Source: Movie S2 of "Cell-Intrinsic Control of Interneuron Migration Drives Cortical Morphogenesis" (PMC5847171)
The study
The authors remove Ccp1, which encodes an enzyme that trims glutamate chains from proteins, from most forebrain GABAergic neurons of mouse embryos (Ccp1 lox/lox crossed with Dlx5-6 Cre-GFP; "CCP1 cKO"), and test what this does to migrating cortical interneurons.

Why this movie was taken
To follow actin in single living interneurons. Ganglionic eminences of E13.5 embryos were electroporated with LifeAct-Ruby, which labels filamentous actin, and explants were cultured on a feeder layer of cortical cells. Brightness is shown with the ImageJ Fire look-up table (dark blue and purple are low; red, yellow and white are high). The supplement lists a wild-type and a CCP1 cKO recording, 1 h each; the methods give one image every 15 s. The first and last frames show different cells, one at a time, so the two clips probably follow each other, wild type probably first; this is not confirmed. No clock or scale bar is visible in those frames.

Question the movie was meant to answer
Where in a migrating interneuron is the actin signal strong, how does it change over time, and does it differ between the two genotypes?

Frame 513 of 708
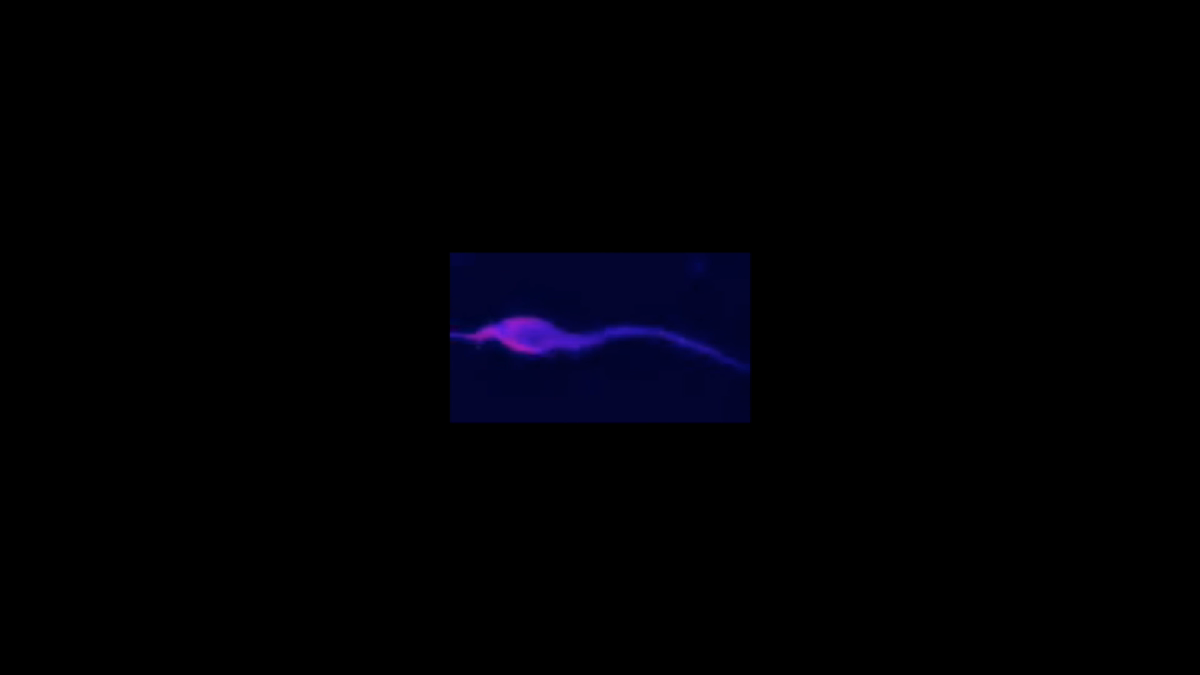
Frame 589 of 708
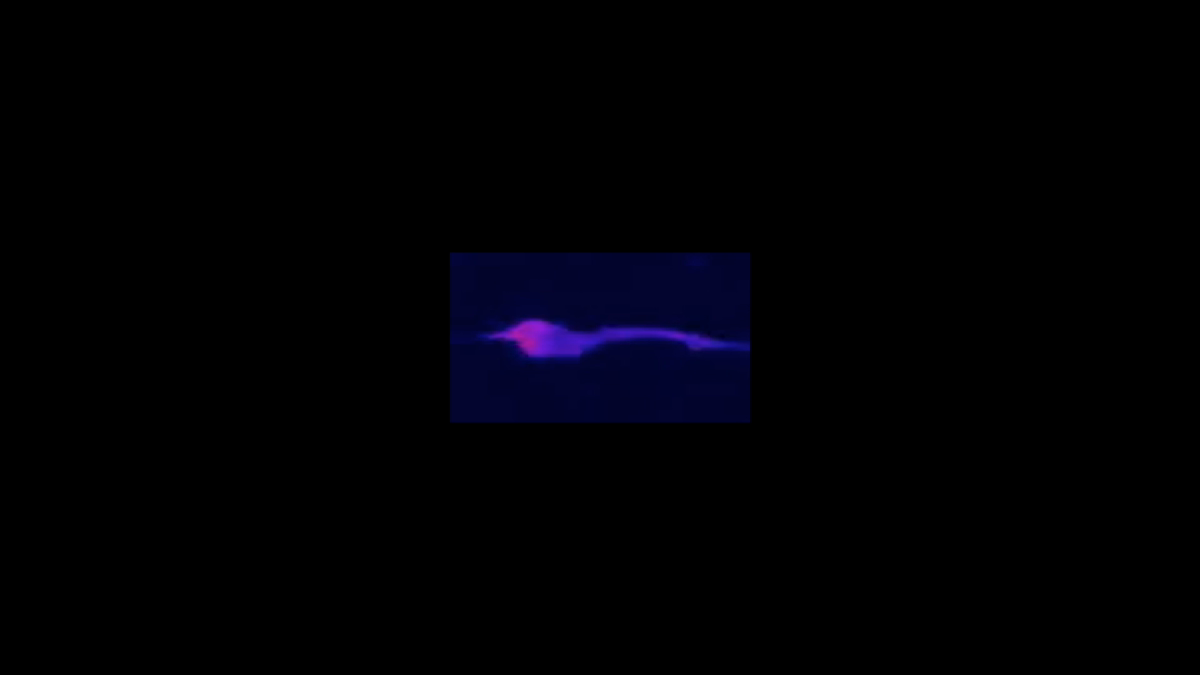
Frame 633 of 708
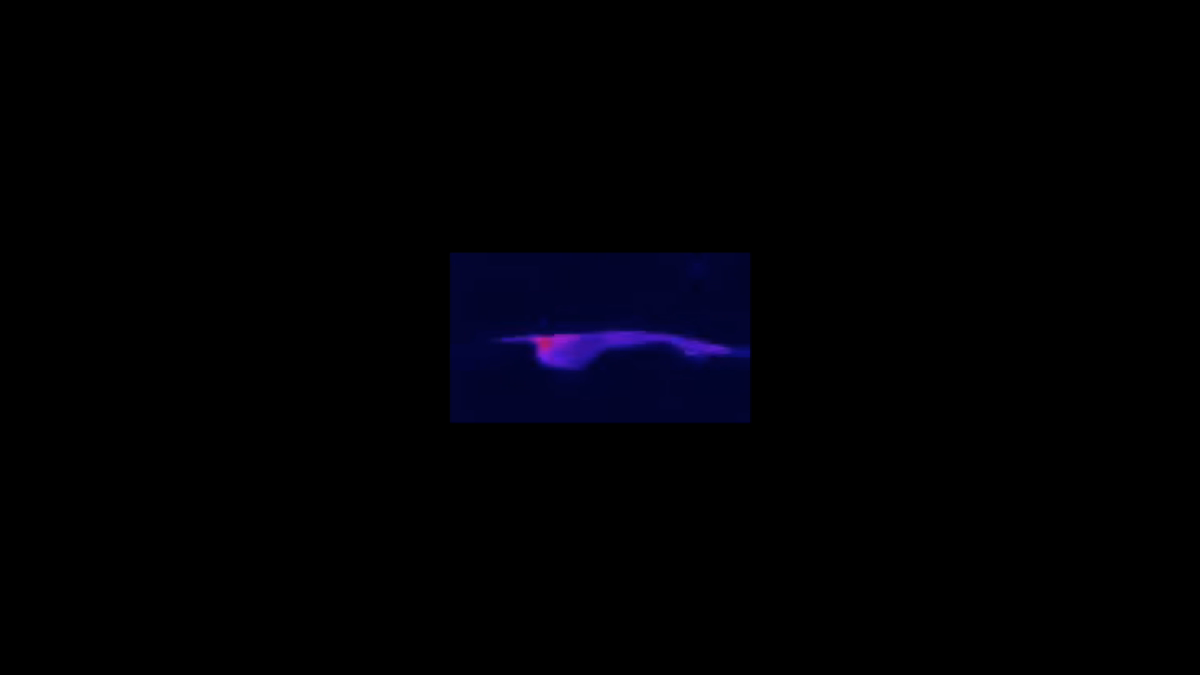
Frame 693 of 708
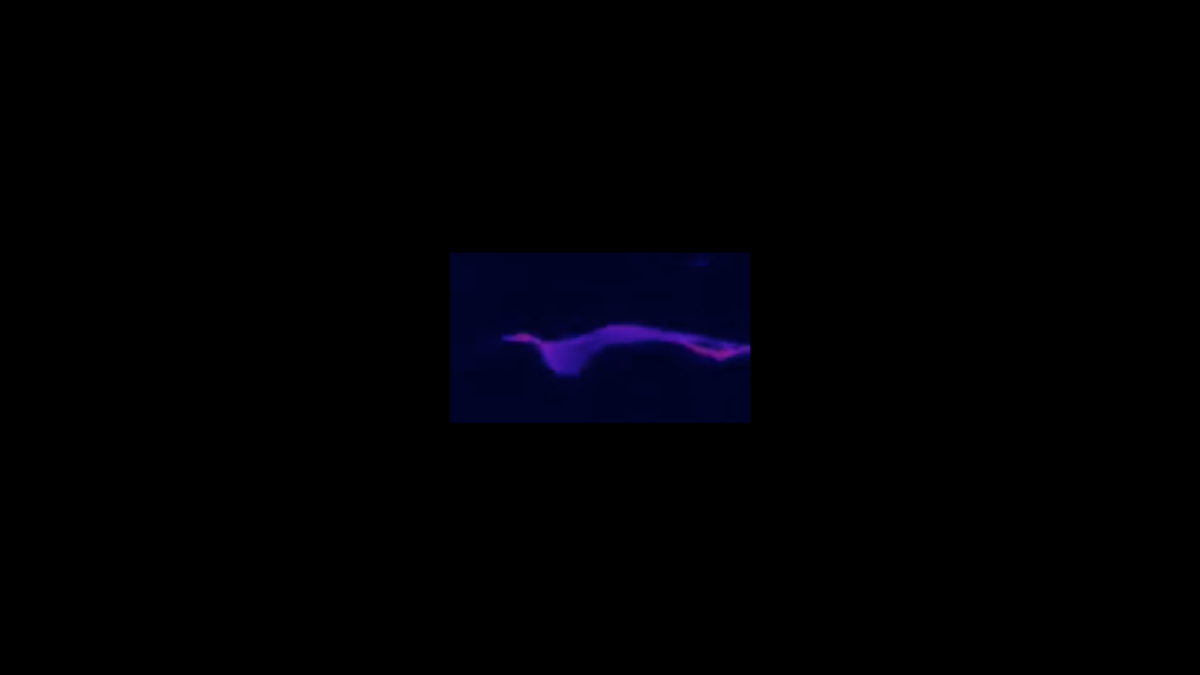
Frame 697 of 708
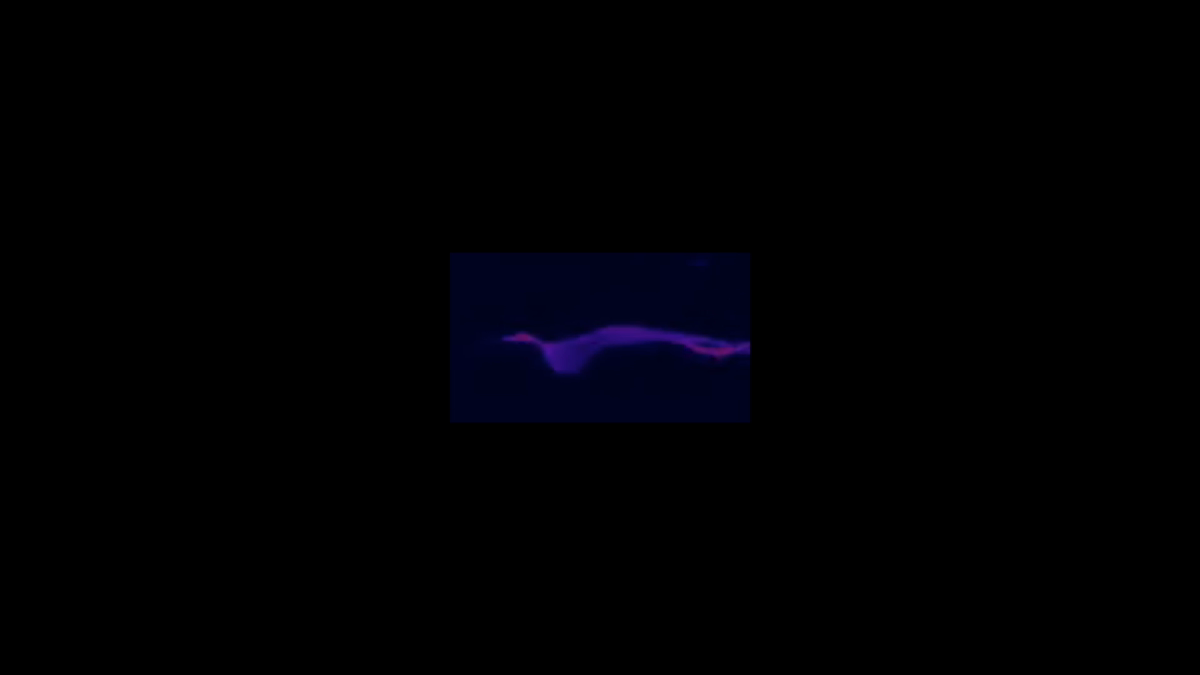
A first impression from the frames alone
Rear F-actin builds long before the cKO soma glides and outlasts its halt, whereas in the wild-type cell build-up and jump coincide. Seen: cKO LifeAct-Ruby moves to the soma flanks and rear taper by 502-513, the soma creeps only slightly until about 589, glides by 633, and a strong rear focus persists at 651-667 after the soma has nearly stopped. In the wild-type cell, rear enrichment appears between 222 and 238 as the soma starts its fast advance. Established: actomyosin contraction at the rear helps push the interneuron nucleus, and MLCK activates myosin. Inference: loss of CCP1 may not remove rear F-actin but lengthen the contractile phase and uncouple it from movement, giving a slow glide in place of a pulse. One cell per genotype, and the cKO cell may simply meet more resistance.

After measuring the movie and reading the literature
Actin timing difference between genotypes not shown
In the one mutant neuron shown, the back of the cell body brightens with actin well before the cell body moves and fades slowly after it stops, but the one normal neuron also has a bright rear that outlasts a halt, so the film does not show that the mutation separates actin from movement.

The comparison rests on one cell per genotype. The tests that would decide it (many cells, nuclear label, volume dye, myosin reporter, true clock) cannot be run on these movies.

A migrating interneuron moves its cell body in jumps, and actin with myosin behind the nucleus is thought to help push it. The first reader saw rear actin build up long before the cKO soma glides and persist after it halts, whereas in wild type build-up and jump coincide.

The cKO half partly holds (1 of 1 cells). Title cards confirm the order of clips. The rear/front thirds ratio passes 1.2 at frame 477 and reaches 1.5 by 489-497, while the rear edge slips slightly back; the centroid has advanced 3 px only at about 530 and the rear edge at 579. Peak speed is at 613-617. The soma stops near 655 with a ratio of about 2, and rear brightness then decays. Against this, a fixed 25 px window shows only a modest early ratio, 1.2-1.3, and its main rise comes with the glide; the front third brightens too at first; and the sign of the correlation lag depends on the measure. So there is an early brightening of the soma, strongest at the rear, and a sharper rear focus that comes with movement.

The wild-type half fails as a contrast. At the one onset seen (211-227), movement and rear actin begin together, actin slightly later. But the same cell is rear-bright at the first usable frames (1.6-1.9 at 139-151), stops by 155 and fades over the next 20 frames. Rear actin outlasting a halt is therefore seen in 1 of 1 halts in each genotype.

Two more facts weaken a genotype reading. The cKO early rise coincides with collapse of a bright, branched trailing process into the rear taper and dimming of the leading process; that this feeds the build-up is inference. And captions (1 h), methods (15 s) and image changes (about 52 and 75) disagree on the clock.

The paper reports an enlarged rear area in cKO and sliding with fewer pauses; it plots area, not lag. A review states that rear F-actin normally precedes nuclear movement here, although the single WT onset does not show it. The 2010 original was not readable.

Commitment: known rear accumulation, enlarged in cKO as published, caught in two cells at different phases (about 70%). Prolonged rear contraction caused by CCP1 loss is untested, about 12%.

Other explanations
1) Loss of CCP1 lengthens rear contraction and uncouples it from movement (about 12%). For: long lead by thirds ratio and slow glide in 1 cKO cell (2.7 v 7.5 px/update); published pMLC increase. Against: WT also shows a bright-rear halt; fixed-window ratio rises mainly with the glide; no myosin reporter; n = 1 per genotype.
2) Cytoplasm or thickness, not F-actin, as the whole cause (about 10%). For: no volume dye; diffuse signal in Movie S3 forms a rear cap at times (rear/front 1.91 and 1.97 in WT, 3.38 in one cKO image; segmentation poor in later cKO images). Against: rim and flank pattern in S2. Untested.
3) Focus change, time base or other (about 8%). Captions give 1 h for both clips, methods 15 s, yet there are only about 52 and 75 image changes, fades included; lags cannot be turned into minutes and may not be comparable. A focus change at 477-493, when the leading process dims, is not excluded. Saturation unlikely (signal far from the white end).
Component, not exclusive: a tether. The branched trailing process collapses at 477-497 before the soma moves; but the thirds ratio keeps rising to 613-639, long after, so it cannot be the whole story.

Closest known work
Nearest opened: PMC5847171 (source; passages): same cells and reporter, larger rear actin area and sliding in cKO; gives no lag or duration.
PMC7490296 (review; passages): live imaging shows rear F-actin precedes nuclear movement and blebbistatin abolishes it in interneurons (citing Martini and Valdeolmillos 2010); same order as the cKO cell, no CCP1.
PMC6634617 (Martini and Valdeolmillos 2010): tried, not in the open collection, not read.
PMC10538647 (review; passages): cKO described as failed actomyosin polarisation with treadmill-like motion; also trailing process retraction after nucleokinesis; no actin timing.
PMC7642122 (JNK in interneurons; passages): no rear actin timing in passages read.
PMC4289176, PMC5331215 (granule neurons; listings only): leading-process actomyosin.
Left as new: only the untested idea that CCP1 loss changes the timing or duration of rear actin.

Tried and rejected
Fire table inversion: median colour distance about 27; red channel used instead. First segmentation cropped the top of the WT soma: replaced; only the leading-process means (about 61 to 33) and the contrary end ratio of 1.0 at 689 are quoted from a check. Conversion of lags to minutes: time base inconsistent. Movie S3 as cytoplasmic control: qualitative only, different reporter, unstable segmentation. Movies S1 and S4: no actin label. The cross-correlation was not used to claim a lag in either direction, because its sign changed with the measure.

